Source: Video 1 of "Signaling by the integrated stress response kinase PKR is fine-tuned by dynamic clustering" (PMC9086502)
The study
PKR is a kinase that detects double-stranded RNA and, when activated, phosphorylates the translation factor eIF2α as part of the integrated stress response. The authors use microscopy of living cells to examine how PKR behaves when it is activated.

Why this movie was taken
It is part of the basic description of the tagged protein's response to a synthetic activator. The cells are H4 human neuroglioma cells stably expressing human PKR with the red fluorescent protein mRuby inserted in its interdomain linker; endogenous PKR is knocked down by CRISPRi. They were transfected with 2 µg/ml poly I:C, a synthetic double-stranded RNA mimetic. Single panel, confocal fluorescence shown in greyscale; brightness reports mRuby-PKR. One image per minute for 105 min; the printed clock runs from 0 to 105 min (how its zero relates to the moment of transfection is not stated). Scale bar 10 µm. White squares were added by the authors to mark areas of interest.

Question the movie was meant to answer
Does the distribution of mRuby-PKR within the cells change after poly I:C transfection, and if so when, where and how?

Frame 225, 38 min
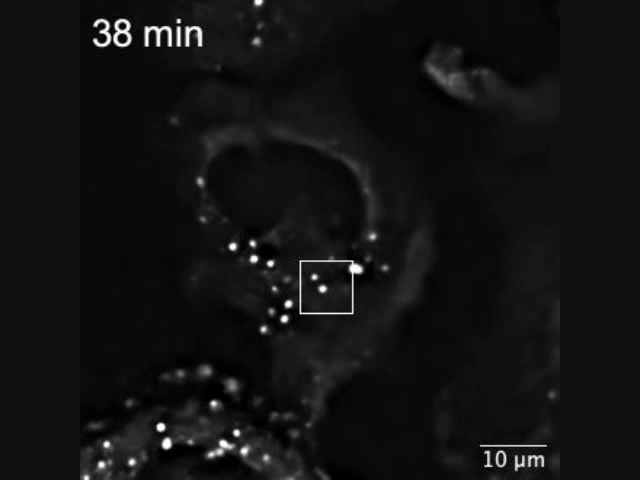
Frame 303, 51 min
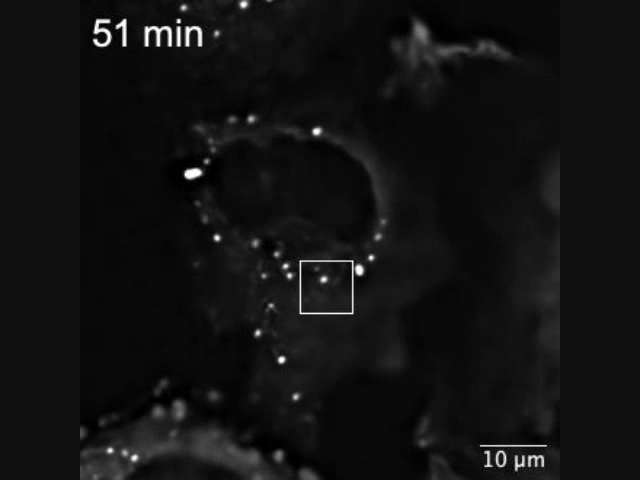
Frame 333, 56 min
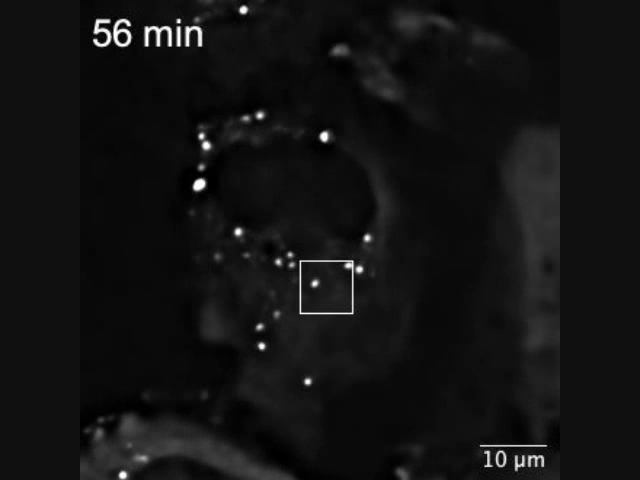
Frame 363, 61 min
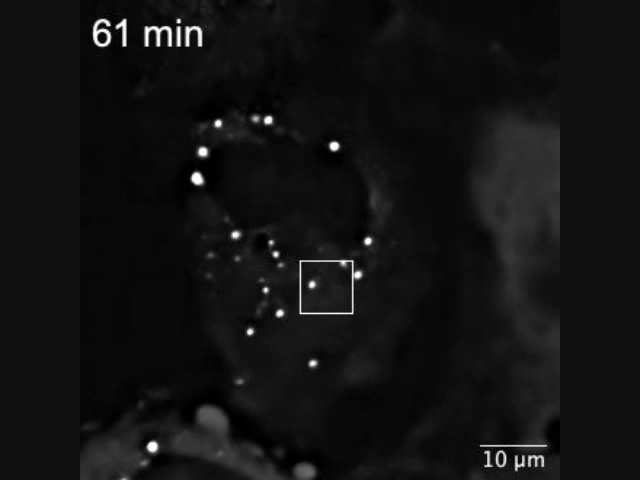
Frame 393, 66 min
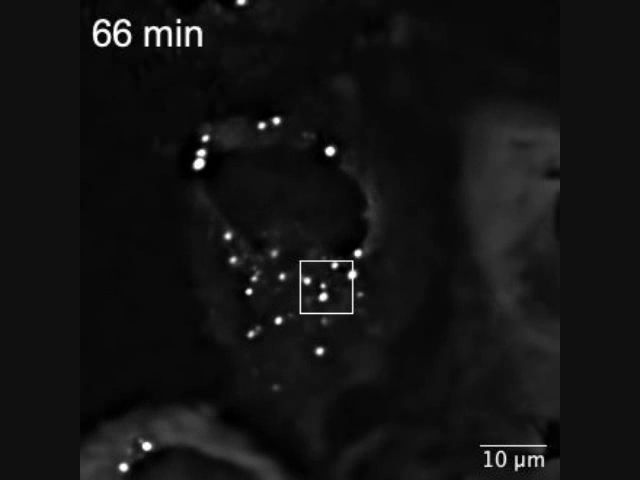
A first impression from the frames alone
The biggest cluster of a burst is often lobed, while its small companions are round. Frames show elongated or doublet bodies for the flank cluster at 36-45 min, the very bright cluster at 51 min and the far neighbour's lower pair at 97-105 min. Smaller foci nearby are round and some round up within minutes after fusing. Size alone slows relaxation, and lobes are easier to resolve in larger bodies. Inference: the large body may instead be PKR coating or trapped on a leaking lipoplex or endosome, with the satellites formed on freed RNA. That would make two physically different kinds of cluster from one event. The exception is the first large focus at 27-30 min, which looks round.

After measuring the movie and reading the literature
Lobed big PKR clusters are often touching clusters
In one movie of cells given synthetic double-stranded RNA, only 2 of 7 large clusters of the RNA sensor PKR were elongated in their own right when they appeared, and four of five long-lasting lobed shapes, at two of three places, were separate clusters in contact.

The first reader proposed that the largest PKR cluster of each burst is lobed and its companions round, perhaps because it is PKR stuck on a leaking lipid-RNA particle. The test this needs, lipid, membrane-damage and RNA labels, cannot be run on these movies. Mechanism stays untested.

The count is against the general claim. Of seven large bodies, two were elongated in their own right when they appeared (flank 1.33; 51 min 1.79), one only while small foci were docked, and four were round. The far neighbour's lobed body is two round clusters that touch at 97 min and are separate at 105 min.

I then timed every elongated episode. None of 42 in bodies below 80 pixels lasted three images; 5 of 27 in larger bodies did. The five come from three sites only. Four episodes at two sites are touching groups; the fifth, the flank body, could not be split. Most large elongations lasted one or two images. So long-lasting lobes belong to large bodies, but are uncommon and mostly contacts.

Rounding times are single cases: a small fusion in about one minute, the 51 min body mostly in three, the smaller flank body not for about ten. That hints at something other than size, but ordinary slow relaxation is not excluded. Outlines are saturated.

Other movies are mixed. Two of five show one irregular large body each, although in V4 its aspect ratio was no higher than that of small foci. In V3 three large bodies were no more elongated than small ones. V6 and V7, only viewed, look mostly round.

V3 does separate classes by composition: no P-body marker in 108 detections of three large bodies, against 94% or more of small detections (bleed-through not excluded). The authors already report this by diameter (Fig. S2A). They also report merging, segregation and an immobile pool, and Figs 2B, 4B, S2A and S3B show large bodies without remark on shape. Corbet et al. (PMC9388085) report labelled poly(I:C) in PKR foci and recruitment as it enters.

My reading, at about 55%, is contact or incomplete fusion between large clusters. An RNA-lipid core stands at about 25%: Lipofectamine 2000 was used, and large bodies can appear within a minute, but endosome markers were negative and most large bodies are round when they appear. What is left as new is a small count on shape duration in one movie. Labelled poly I:C with a lipid or galectin marker, at matched size, would decide.

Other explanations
1. PKR on a leaking lipoplex or endosome, satellites on freed RNA (about 25%; compatible with the main reading). FOR: V3 first large body is absent in frame 144, 82 px in 150 and 118 px in 156, and main 51 min appears within a minute; Lipofectamine 2000 was used; large V3 bodies lack P-body marker, 0 of 108 repeat detections of 3 bodies, against 94% or more of small detections (bleed-through and a red threshold that favours P-body foci not excluded); in Fig. 4D, by eye and not measured, K3L is brightest in the largest cluster. AGAINST: no overlap with EEA1, LAMP1 or LC3 in the paper's representative images; 4 of 7 large bodies are round when they appear; V3 large bodies are not more elongated than small. No lipid seen at all.
2. Slow liquid relaxation growing with size (about 20%): fits 51 min and the size dependence of episodes; one counter-case (flank).
3. Small clusters lobed but unresolved: not excluded in the confocal movie. V4 small foci have higher circularity, but pixel size and blur favour this; my shrink-and-blur control was uninformative.
4. Stiff or gel-like network: the paper's FRAP immobile fraction is about 0.5, with wide spread, not reported by size in what I read.
5. Saturation and halo exaggerate necks and hide lobes; they cannot create the far pair, which separates.
6. A moving focal plane could bring a third body into view at 80 min; not tested.

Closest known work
Nearest opened: PMC9086502 (source; passages and figures). Same: size-defined populations, merging, segregation, immobile pool. Left over: how often and how long large bodies are elongated.
PMC9388085 (Corbet et al. 2022; opened in passages): labelled poly(I:C) lies in PKR foci and PKR is recruited to dsRNA foci as poly(I:C) enters; longer dsRNA gives larger focus volume; foci fuse and split; entry sites discussed. Differs: no shape classes within a burst and no lipid test in the passages read; its supplement was not available here.
Found, not opened: PMC11234502 (review), PMC7156650 (galectin-9 reporting of siRNA release).

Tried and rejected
'The biggest cluster is often lobed': narrowed, 2 of 7 at first appearance. Far lower pair as one lobed body: rejected, contact. AR as mark of the large class: rejected in V3, and not supported by AR in V4. Splitting the flank body by higher thresholds: failed. Shrink-and-blur control: uninformative. First tracking failed because of the drawn box and a wrong start point, redone. Automatic new-object list contains false births and is used only as a check. In a check the far pair is listed as ending 'round' because its two bodies separated, not because they merged. Smallest size bins are pixel-limited.

